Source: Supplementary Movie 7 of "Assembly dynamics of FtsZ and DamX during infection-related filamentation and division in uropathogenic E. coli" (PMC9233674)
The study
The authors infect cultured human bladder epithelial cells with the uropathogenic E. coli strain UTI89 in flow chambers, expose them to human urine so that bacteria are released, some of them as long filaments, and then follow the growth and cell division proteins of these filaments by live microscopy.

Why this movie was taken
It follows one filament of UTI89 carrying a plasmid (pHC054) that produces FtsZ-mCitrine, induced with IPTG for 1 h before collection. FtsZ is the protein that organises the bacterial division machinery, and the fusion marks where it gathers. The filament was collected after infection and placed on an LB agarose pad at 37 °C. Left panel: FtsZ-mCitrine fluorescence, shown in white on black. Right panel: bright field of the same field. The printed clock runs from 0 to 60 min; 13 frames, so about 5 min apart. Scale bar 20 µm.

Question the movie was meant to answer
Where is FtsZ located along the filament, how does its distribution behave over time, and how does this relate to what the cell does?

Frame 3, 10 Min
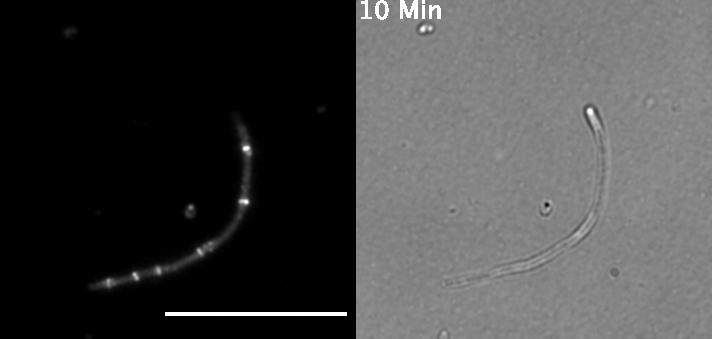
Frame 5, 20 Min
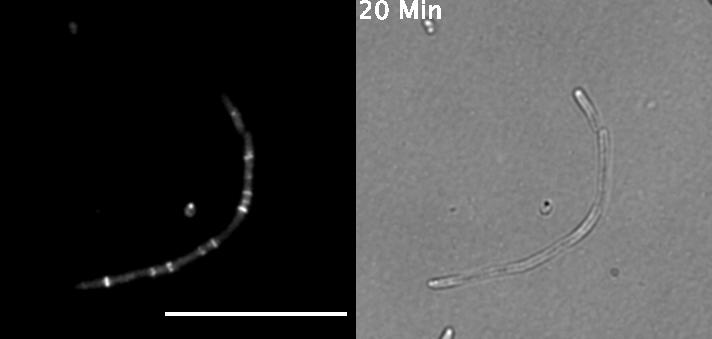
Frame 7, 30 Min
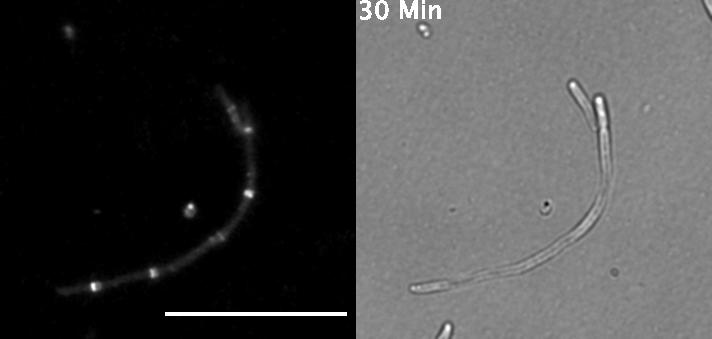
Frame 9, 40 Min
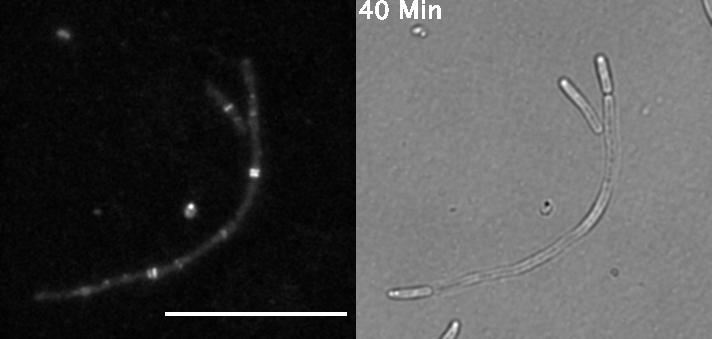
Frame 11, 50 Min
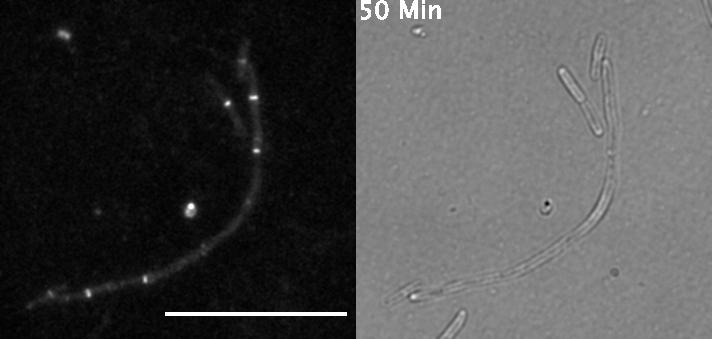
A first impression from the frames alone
By 30 min FtsZ settles into a near-regular pattern in which pole-to-first-ring distance is about half the ring-to-ring distance. At 0 min the band spacing is irregular. By 30 min five sites lie at roughly 0.11, 0.31, 0.47, 0.70 and 0.89 of the filament length (my estimates from the contact sheet, about ±0.02). These are close to the series 0.1, 0.3, 0.5, 0.7, 0.9. The central site fits worst, is weakest, and is the one that never divides. By 45 min the four outer sites of the longer filament lie near 0.10, 0.26, 0.76 and 0.92, closer to a six-site series, while the central bands fit neither series. Standing-wave Min patterns are known to give half-length end segments in E. coli filaments, so the fit suggests a Min-like ruler. The inference is that growth shifts the preferred number of sites and leaves the centre frustrated. That would explain why end rods are about 4 µm and interior cells about 7 µm, and why central bands keep moving.

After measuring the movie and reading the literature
Division rings briefly space evenly in one filament
In one bacterial filament released from infected bladder cells, the five main division-protein rings sat for about ten minutes some 7 µm apart with half that distance at the tips, but the pattern was looser before and after, and the Min system suggested as its cause was not tested.

A Min label, a min mutant, a nucleoid label and many filaments are what this claim needs, and none is available here. What can be judged is ring position in one filament.

FtsZ starts in unevenly spaced bands and by 15-20 min breaks into seven to twelve. At 25, 30 and 35 min five main bands stand out; at 30 min they lie at 0.121, 0.306, 0.545, 0.701 and 0.900 of a 36 µm filament. End segments average 4.0 µm and gaps 7.0 µm, a ratio of 0.57. The half-end series fits with rms 0.022, twice as well as equal spacing. That is three of the six frames claimed, and they hold the same rings carried by growth: one configuration. Loose random placement seldom does this (p=0.0002 to 0.0016), but strong exclusion between rings and poles can (p=0.013 to 0.066).

Several measurements go against a lasting pattern. At 20 and 40 min equal spacing fits better, and at 30 min the fit vanishes if faint bands count. At 50 min a six-site series fits only with two faint peaks chosen among others. The central piece at 55-60 min fits poorly.

The five-to-six shift is mostly bookkeeping: losing end cells at 0.1 and 0.9 turns 0.3 and 0.7 into 0.25 and 0.75. Length does not set the number: five sites at 36.1 and 39.3 µm, six at 36.8 µm. New at 45 min are a ring 3.3-3.6 µm from each new pole and shifted centre bands.

Of three usable other movies none keeps the rule throughout. SM13 starts at 0.28/0.755 but becomes equal quarters. SM14 starts near thirds; later its three bright rings fit, all five do not. The ΔdamX cell in SM10 fits at 0 and 15-20 min, not at 10 min.

A Min-type ruler remains the best single explanation at about even odds, because MinCD zones in filaments are reported ~7 µm apart. It is inference. Nucleoids every ~3.5 µm could give the same spacing at every second gap.

The paper plots profiles at 0, 5, 15 and 20 min and calls spacing highly irregular, which holds for much of this movie but less for the main rings at 25-35 min. From memory, the half-end rule is known in antibiotic filaments (Wehrens 2018, cited in a check, not opened). What is left as new is one brief example in one infection filament.

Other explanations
1) Generic exclusion between rings and from poles (25%). For: a 5 µm gap with 3.3 µm pole exclusion gives fits this good at p=0.066; 4/3 µm p=0.013. Against: these values nearly build in the pattern; looser nulls p=0.0002-0.0016.
2) Nucleoid gaps (15%), possibly together with Min. For: DNA is unlabelled here; nucleoids lie every ~3.5 µm, so every second gap gives ~7 µm, and the later SM13 spacing of ~3.5 µm matches every gap. Against: nucleoid patches are reported as irregular.
3) Chance or selection of frames and thresholds (10%). For: one configuration, 13 frames, fit lost at low threshold and at 20 and 40 min. Against: same rings stay in place for three frames; p values above.
4) Tracing, focus or display artefact: unlikely for main rings. Contrast is rescaled between frames (background median 0 to 11), which affects faint bands.

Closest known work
Nearest paper opened: PMC4429545 (passages), a review giving MinCD zones at ~7 µm spacing in filaments, likely to restrict Z-rings. Same length scale; not infection filaments, no ring fractions. Left as new: a measured half-end set of Z-rings in one infection-released filament.
Wehrens et al. 2018, Curr Biol: not opened; citation seen in PMC6133276. From memory it reports (2i-1)/2n division sites in antibiotic or SOS filaments with a role for Min; a lead only, but if right it is the same rule in another stress.
PMC4923923 (passages): striped Min modes and their persistence; no infection filaments.
PMC5061873 (passages): FtsZ-deprived filaments reuse potential septation sites; authors suggest Min/Noc.
PMC6133276 (passages): CRISPRi filaments recover; no fractional fit seen.
PMC9233674 (source, passages opened): calls Z-ring spacing irregular; says antibiotic/SOS filaments place FtsA rings evenly.

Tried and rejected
- Equal spacing i/(n+1): worse at 25-35 min (0.046-0.050 vs 0.019-0.027), but better at 20 and 40 min, and at 0 min with threshold 1.2 (0.036 vs 0.062).
- Growth alone resetting n from 5 to 6: not supported.
- A cleanly irregular start: partly rejected; the outermost strong (non-polar) rings are already 3.8-4.7 µm from the poles at 0-5 min.
- 25, 30 and 35 min as replicates: rejected, same rings.
- SM13 and SM14 as clean repeats: rejected; SM13 becomes quarters, and SM14 fits only with its bright rings.
- SM10 as irregular at 0 min (my earlier wording): corrected; its three main bands fit n=3, but 10 min does not fit.

